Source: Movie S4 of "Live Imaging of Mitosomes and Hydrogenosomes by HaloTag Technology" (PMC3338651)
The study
The authors test HaloTag, a protein tag that covalently binds an added fluorescent ligand, as a tool for imaging mitochondria-related organelles in two living anaerobic parasites, Giardia intestinalis and Trichomonas vaginalis.

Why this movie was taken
It is the transmitted-light companion (Nomarski differential contrast, greyscale, single panel) to Movie S3, the fluorescence movie of the same field. The cells are live T. vaginalis (strain T1) carrying a plasmid for hydrogenosomal frataxin fused to HaloTag. They were incubated with the TMR-Halo ligand, washed, and mounted in 2% low-melting agarose in PBS to slow down these rapidly moving cells. No fluorescence is shown here, so the organelle label cannot be seen in this file. Movie S3 was taken at 10 s intervals and is displayed at 2 frames per second; the interval is not stated separately for this movie but is presumably the same. The file has 60 frames. No clock is printed, and no scale is given.

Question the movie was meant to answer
What do the cell's outline, shape and position look like over time in the field where the labelled organelles were imaged?

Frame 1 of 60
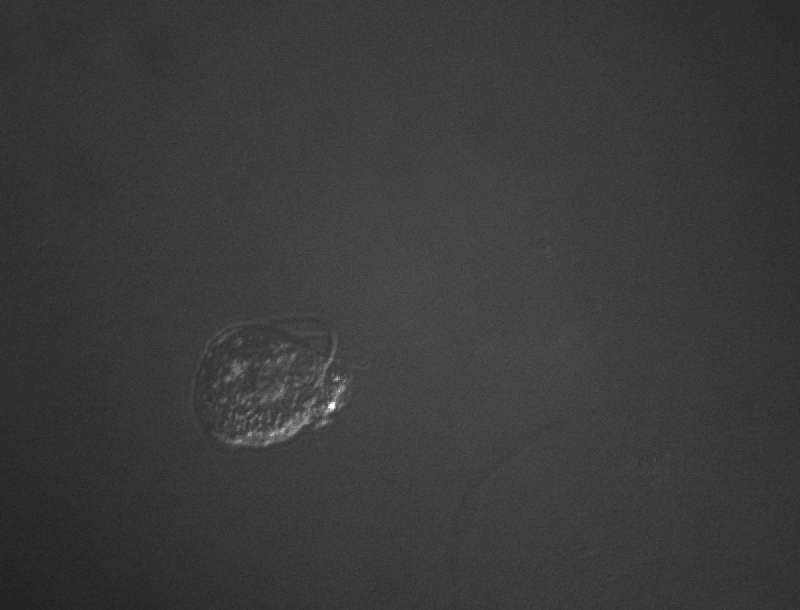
The system is a single live *Trichomonas vaginalis*, an anaerobic flagellate without conventional mitochondria. Its hydrogenosomes break down pyruvate and malate, making ATP by substrate-level phosphorylation and releasing hydrogen. They also assemble iron–sulfur clusters, and frataxin, the tagged protein, takes part in that work. In this species four anterior flagella drive swimming together with a recurrent flagellum, which runs along about two-thirds of the body as the edge of an undulating membrane and has no free end (PMC8630684). A microtubular axostyle stiffens the cell and pokes out at the rear, and hydrogenosomes typically line the axostyle and the costa. An actin cortex lets some isolates turn amoeboid on surfaces, but an isolate called T1, the strain name used here, mostly stayed in the flagellate form (PMC10434240).

The tag is invisible here, so this movie tests how the cell body behaves while the organelles are imaged, and therefore how much organelle displacement could come from whole-cell movement.

The cell begins broad and ovoid rather than slender and pear-shaped, perhaps because agarose confines it or because it is flattening. Its cytoplasm is packed with granules, some of which could be hydrogenosomes, though contrast alone cannot separate them from vesicles or glycogen-rich material. A smooth, granule-free margin bulges along one side and ends in a curved ridge, either part of the undulating membrane or a cortical fold. A fine projection beyond the adjacent end is either the axostyle tip or a flagellum; one frame cannot show which.

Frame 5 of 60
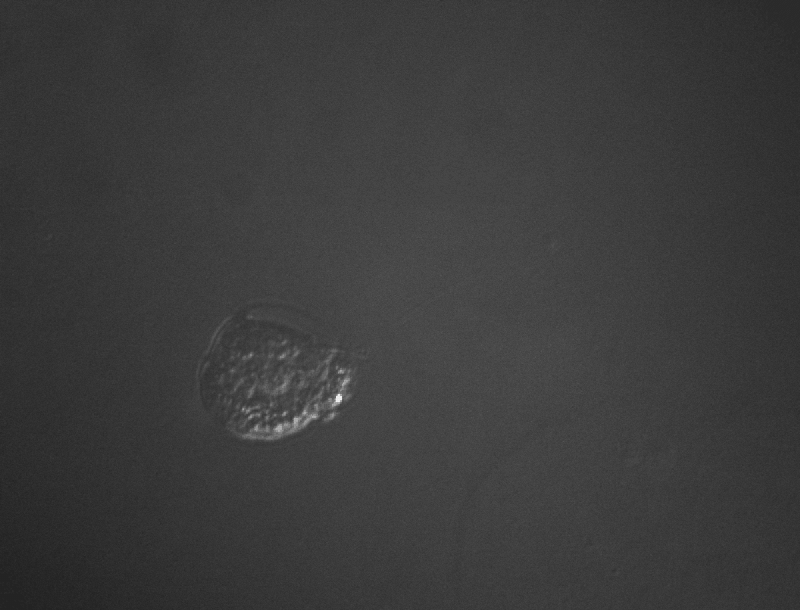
The cell is moving one edge while staying almost in place. The clear, granule-free lobe beside the curved ridge domes slightly, then collapses, leaving the margin indented. By the next frame a new smooth dome stands on the same side, and it has now flattened into a longer crescent. If frames are 10 s apart, each change takes 10 s or less, and several could pass unseen between frames.

Two processes could do this. The undulating membrane could be beating, so that each frame catches its thin fin in a different position; the thin double outline of the dome suits a sheet with a thickened edge. Or the actin cortex could be weakening locally, letting pressure push out a bleb that the cortex then pulls back. The rounded dome fits either, and the ridge's disappearance could be a fin edge turning as easily as a fold being lost.

The opposite side and its granule cluster hold their position, while interior granules rearrange modestly, so hydrogenosomes could be displaced locally without swimming. The fine projection also stays put and straight, which suits the axostyle tip better than a beating flagellum.

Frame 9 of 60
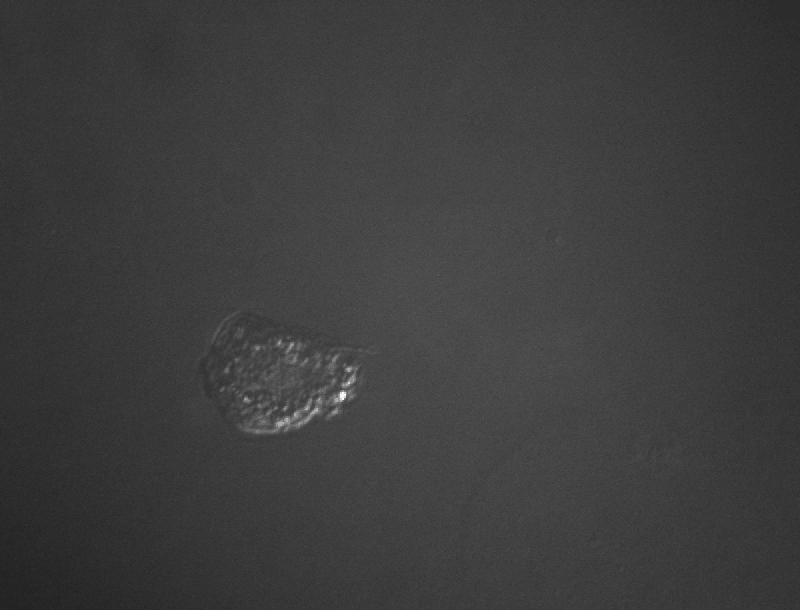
The cell's flank rises to its tallest extension so far, then lies down, leaving a more tapered body. The clear crescent gives way within one frame to a tall, granule-free sail with a curved, finger-like leading edge and a faint veil behind it. One frame later only a stub remains, and then the margin is nearly straight for two frames.

The thin, pointed form with a trailing veil does not look like a simple pressure bleb. A permanent undulating membrane bent sharply by its recurrent flagellum would look like this, and so would an actin-supported lamella that folds and retracts. The completeness of the change within a frame makes the fin the easier reading, but neither is proved. Granules stay out of the sail, so organelles probably do not enter these extensions.

The lowered margin now leads into the fine projection, which stays straight and anchored at the same end. That favours the axostyle tip over a beating flagellum, though it is not proof. A smooth oval patch, perhaps the nucleus or a vacuole, shows in the middle of the tapered body. The granule cluster near the projection shifts only slightly, together with faint marks in the surrounding gel, so the cell reshapes without travelling.

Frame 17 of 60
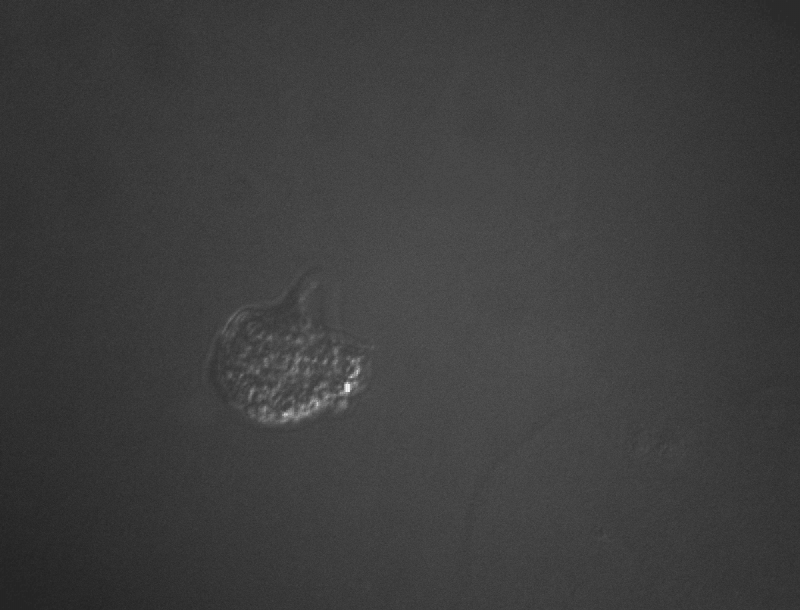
The cell keeps raising and lowering the same flank, with short rests rather than one long pause. The margin is flat at frame 10, a small peak stands near the fine projection at 11, and the margin lies flat again at 12–14. A low, clear crescent then appears near the rounded shoulder at 15, a fold at 16, and by 17 a tall, tapering horn with a faint veil trailing toward the projection.

The same stretch of margin is used each time. That suits a permanent undulating membrane seen at scattered moments of its beat, perhaps with pauses, though repeated actin lamellae from one anchored site remain possible. Three flat frames in a row do not argue against a beating membrane, because frames this far apart cannot show what happened between them. The low-to-tall order at 15–17 looks like growth, but it could equally be three unrelated beat positions.

The smooth oval patch is open at 12–14 and is covered by rows of granules from 15, while the body behind the flank rounds up. Internal flow, rocking of the cell or a change in focus could do this. Granules stay out of the horn, and the bright granule near the projection shifts only as far as the surrounding gel does, so organelle displacement here would come mainly from reshaping, not swimming.

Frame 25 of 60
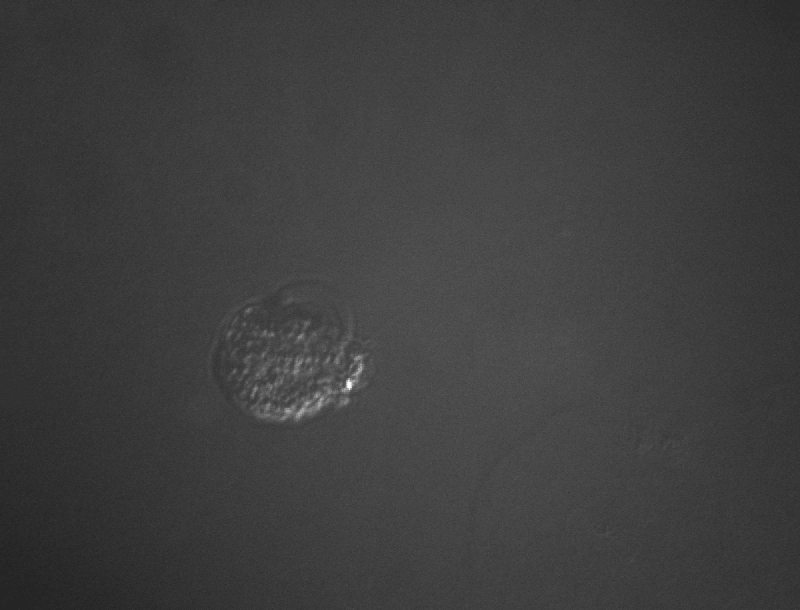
The cell now raises and drops its flank extension from one frame to the next. The horn is gone at frame 18, a tall double-edged sail stands at 19, and the margin is flat and tapered again at 20. A horn rises at 21, a clear rounded hood replaces it at 22, the flank is flat at 23, and a hood stands again at 24 and 25.

A full swing between flat and about a third of a cell length therefore takes 10 s or less if that is the frame interval, and the similar hoods at 22, 24 and 25 are not one lasting protrusion. Such quick, complete and repeated reversals, returning to nearly the same hood, fit a ready-made undulating membrane moved by its recurrent flagellum better than an actin lamella built and dismantled each time. Nothing here reports dynein or actin, so this remains an inference. Horn and hood are probably two positions of the same fin.

The body tapers and the smooth central patch opens when the flank is flat, clearly at 20 and 23, and granular cytoplasm bulges into the base of the hood at 22, 24 and 25 while the rim stays clear. Granules, and perhaps hydrogenosomes among them, therefore shift toward and away from the active flank within one frame, even though the bright granule near the projection barely moves and the cell does not travel.

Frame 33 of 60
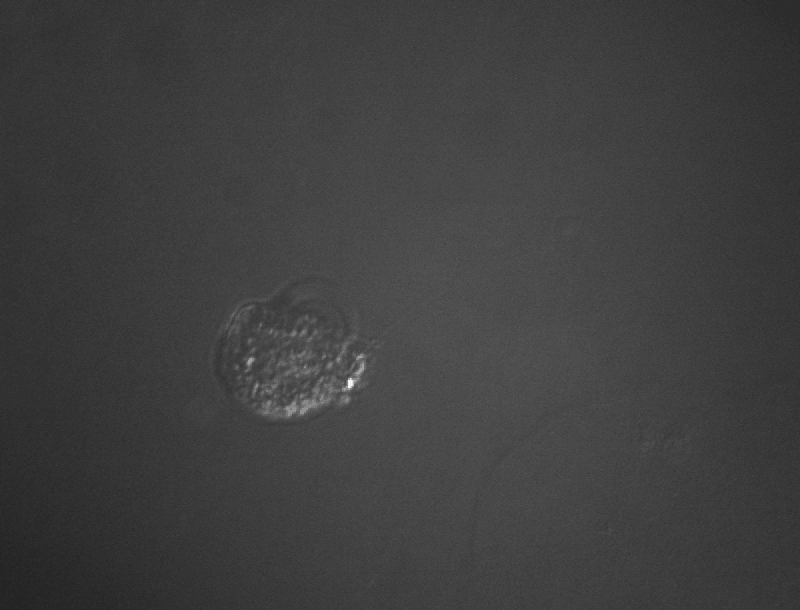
The cell keeps working the same flank, with only a brief rest. The hood narrows to a horn at frame 26, then an upright finger at 27–28. A horn stands nearer the fine projection at 29, a hood reopens at 30, a low veil follows at 31, the margin is flat at 32, and a hood is back by 33.

Almost the same shapes keep returning in mixed order along one stretch, about two-thirds of the cell's length. In *T. vaginalis* the recurrent flagellum likewise runs along about two-thirds of the body (PMC8630684), so the extension matches the undulating membrane in extent as well as form. Repeated actin-driven lamellae are not excluded, and the sampling is too sparse to follow a wave. Which end is anterior stays open: the extension stops a little short of both ends. The projection's stillness favours the axostyle tip, while a flagellum at rest is possible.

Granular cytoplasm bulges beneath the hood and flattens when it disappears, while the bright granule near the projection stays put. Hydrogenosomes could therefore shift locally without the cell travelling.

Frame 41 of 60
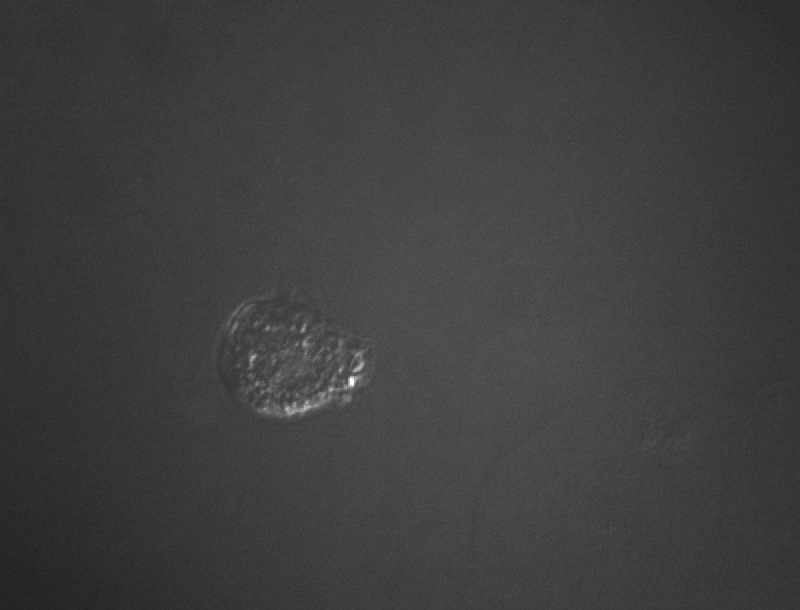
The cell keeps cycling its active flank and shows no sign of tiring. The clear hood narrows to a hooked finger, rises as a tall horn with a trailing veil by frame 36, opens into a hood at 37, is gone at 38, returns by 40 and is a low stub at 41. These extensions span the same stretch, from the rounded shoulder toward the fine projection, so a permanent undulating membrane caught at different beat phases now seems somewhat more likely to me than a new actin lamella each time. The sampling still cannot show a travelling wave.

Whichever motor is at work, dynein or actin and myosin, it needs ATP, so the labelled, embedded cell is still energetically active.

The body tapers and the smooth central patch reappears when the extension is down, as at 38 and 41, suggesting that the body deforms along with it. The bright granule stays put, so hydrogenosome shifts here would still be mostly local.

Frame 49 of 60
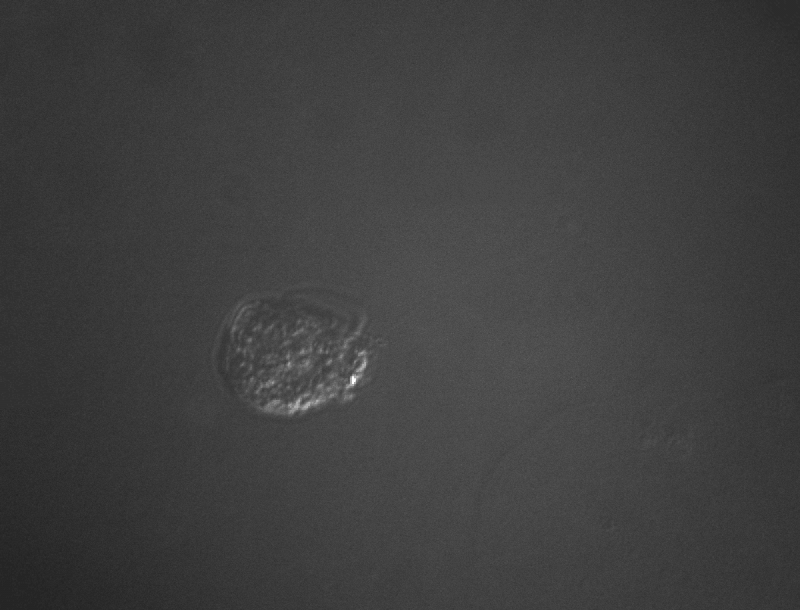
The cell keeps cycling its flank through the same few shapes, lying flat once on the way. The stub gives way to a low veil at 42, a small rounded knob near the shoulder at 43, a hood at 44, a tall horn at 45 and a hood at 46. The flank is flat at 47, with the body tapered and the smooth central patch open, and a hood much like the one at 46 is back by 48.

Dropping completely and returning to almost the same arc two frames later fits a preformed undulating membrane sampled at different beat positions better than an actin lamella rebuilt each time, though repeated protrusion from one anchored site remains possible. By 49 the extension is lower and longer, with its curled end near the fine projection. This could be a bend further along the membrane, but the sampling cannot establish a travelling wave.

Granular cytoplasm fills the flank beneath the low veil at 49, whereas the body was more tapered beneath the one at 42. Body shape therefore does not simply follow extension height; slower cortical contraction, internal flow or rocking may contribute. The bright granule barely moves, so the cell remains in place.

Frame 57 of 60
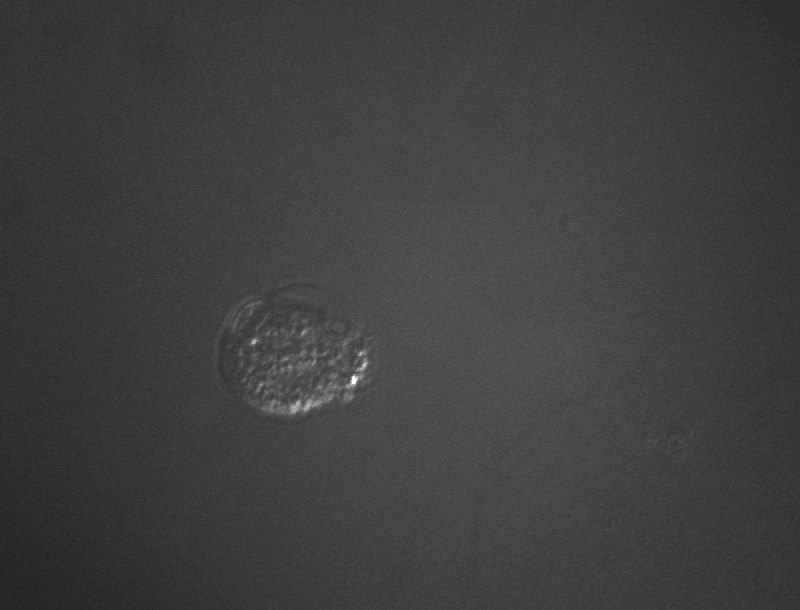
The cell alternates between a raised and a flat flank almost frame by frame. A tall, double-edged loop stands toward the fine projection at frame 50 and the flank is flat at 51. A long veil peaks near the projection at 52, and the flank is flat at 53. A clear hood appears by the rounded shoulder at 54, the flank is flat at 55, and low arcs are back at 56 and 57, the later one reaching further toward the projection.

Because the flank lies flat at 55, the hood at 54 and the arcs at 56–57 are separate excursions, not one crest creeping along the cell. This quick up-and-down favours an undulating membrane whose beat is faster than the sampling; a slowly spreading lamella or bleb fits poorly. No direction of travel can be read from frames this far apart.

The body tapers with each flat frame, at 51, 53 and 55, and rounds again beneath the extensions, with the smooth central patch clearest at 53. Granular cytoplasm therefore moves in and out of the flank within a frame, too. The bright granule by the projection barely moves, so any hydrogenosome shifts probably still reflect local deformation or rocking rather than travel.

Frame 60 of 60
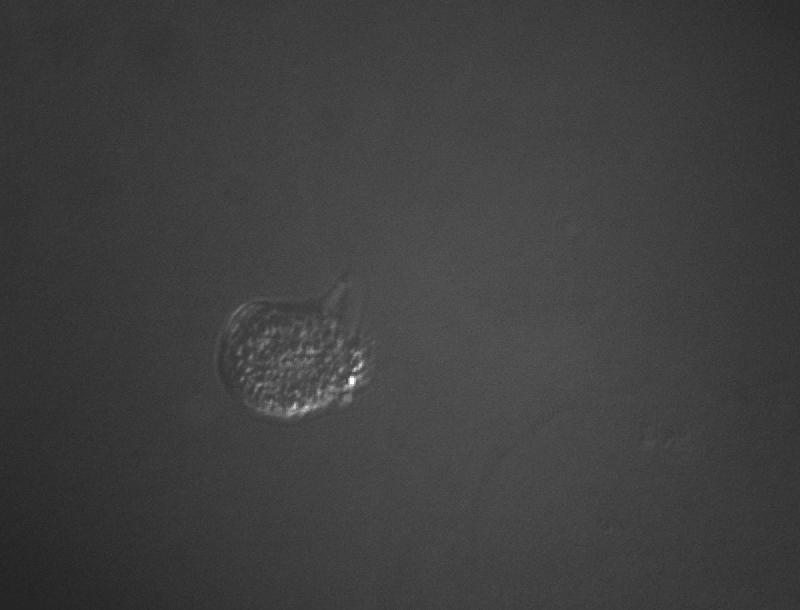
The cell ends the movie as active as it began, lowering its flank and raising it again without travelling. The low arc is gone at frame 58, leaving the body tapered with its smooth central patch visible. A hooked, granule-free finger rises mid-flank at 59, and by 60 a straight horn stands closer to the fine projection with a veil behind it.

The shift of the crest toward the projection would suit a bend passing along an undulating membrane, or a lamella sweeping sideways. Two frames cannot give a direction, though, since the membrane may have beaten many times between them.

Granular cytoplasm refills the flank between 58 and 59, hiding the patch. Flow or cortical relaxation could do this, but so could the cell rocking slightly about its long axis. The nearly stationary bright granule rules out substantial travel but not rotation. Hydrogenosome shifts in the companion movie could therefore reflect deformation or rocking as well as active transport.

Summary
A live *T. vaginalis* cell keeps raising and lowering a thin, granule-free extension along one flank for the whole movie without swimming away. If frames are 10 s apart, the movie spans about 590 s. The extension appears as horns, hoods, fingers and low veils, up to about a third of the cell's length tall, and the flank lies flat in about 17 of 60 frames. Flat frames occur throughout (8–10, 12–14, 18, 20, 23, 32, 38–39, 47, 51, 53, 55, 58), never more than three in a row, so no long pause is seen. The shape changes as much from one frame to the next as over longer intervals, yet nearly identical shapes return much later (26 and 45, 25 and 46).

This best fits the undulating membrane, a permanent fin moved by its recurrent flagellum and sampled far more slowly than it beats. Its base covers about two-thirds of the cell, like the recurrent flagellum of this species (PMC8630684), and an isolate called T1, the strain name used here, mostly keeps the flagellate form (PMC10434240). Repeated actin-driven protrusion is less likely but not excluded. Either needs ATP, to which hydrogenosomes normally contribute. The body tapers when the flank is flat and usually rounds when it is raised.

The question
The movie answers this clearly for outline and position, but only indirectly for what drives the changes. The outline is ovoid with a clear margin at frame 1, tapered at 9, domed by a hood at 33, rounded under a low veil at 49, and horned at 60. Most change is confined to one flank, while the opposite side keeps its curve. The cell shifts by about a fifth of its length, nearly all by frame 21, and faint background marks shift by the same amount within about 3% of a cell length. This is drift of the gel or stage, not swimming. Companion-movie organelle tracks therefore need correction for drift and body deformation. Hydrogenosomes cannot be identified in this file.

In the companion fluorescence movie, after removing that drift, one row of labelled hydrogenosomes swings by about an eighth of the cell's length between neighbouring frames, while another group stays put. That is local movement within a stationary cell. It could be carried by the same deformation or rocking seen here, but the swings do not match the flank's state reliably enough, frame for frame, to show a link.

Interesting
The crest sometimes stands near the shoulder and sometimes near the fine projection, but between consecutive raised frames it moves either way, so no travelling wave can be claimed. Aliasing of a fast beat is the likely reason. Imaging at 100 frames per second or more, with labelled tubulin and actin, would separate a beating membrane from a protrusion. It would also show which end is anterior: the projection stays straight and nearly still throughout, which favours the axostyle tip.

Granules stay out of the extension, even when they fill its base at frames 25 and 49. The extension may be too thin to admit organelles, as expected of an undulating membrane, or a cortical barrier may hold them back. Exclusion of visible granules is fairly certain; the cause is not. Three-dimensional imaging with membrane and hydrogenosome labels, with and without actin inhibition, would test this.

The smooth central patch shows mainly when the body tapers (8–10, 12–14, 20, 23, 32, 38, 47, 53, 58) and is covered by granules when it rounds (17, 25, 59). Cytoplasmic flow, rocking or focus could explain this. The association is moderately secure, the mechanism uncertain. The companion movie also has a label-free oval in the middle of the cell, bordered by hydrogenosomes, which may be the same structure and perhaps the nucleus. A nuclear stain with fast z-stacks would distinguish these.

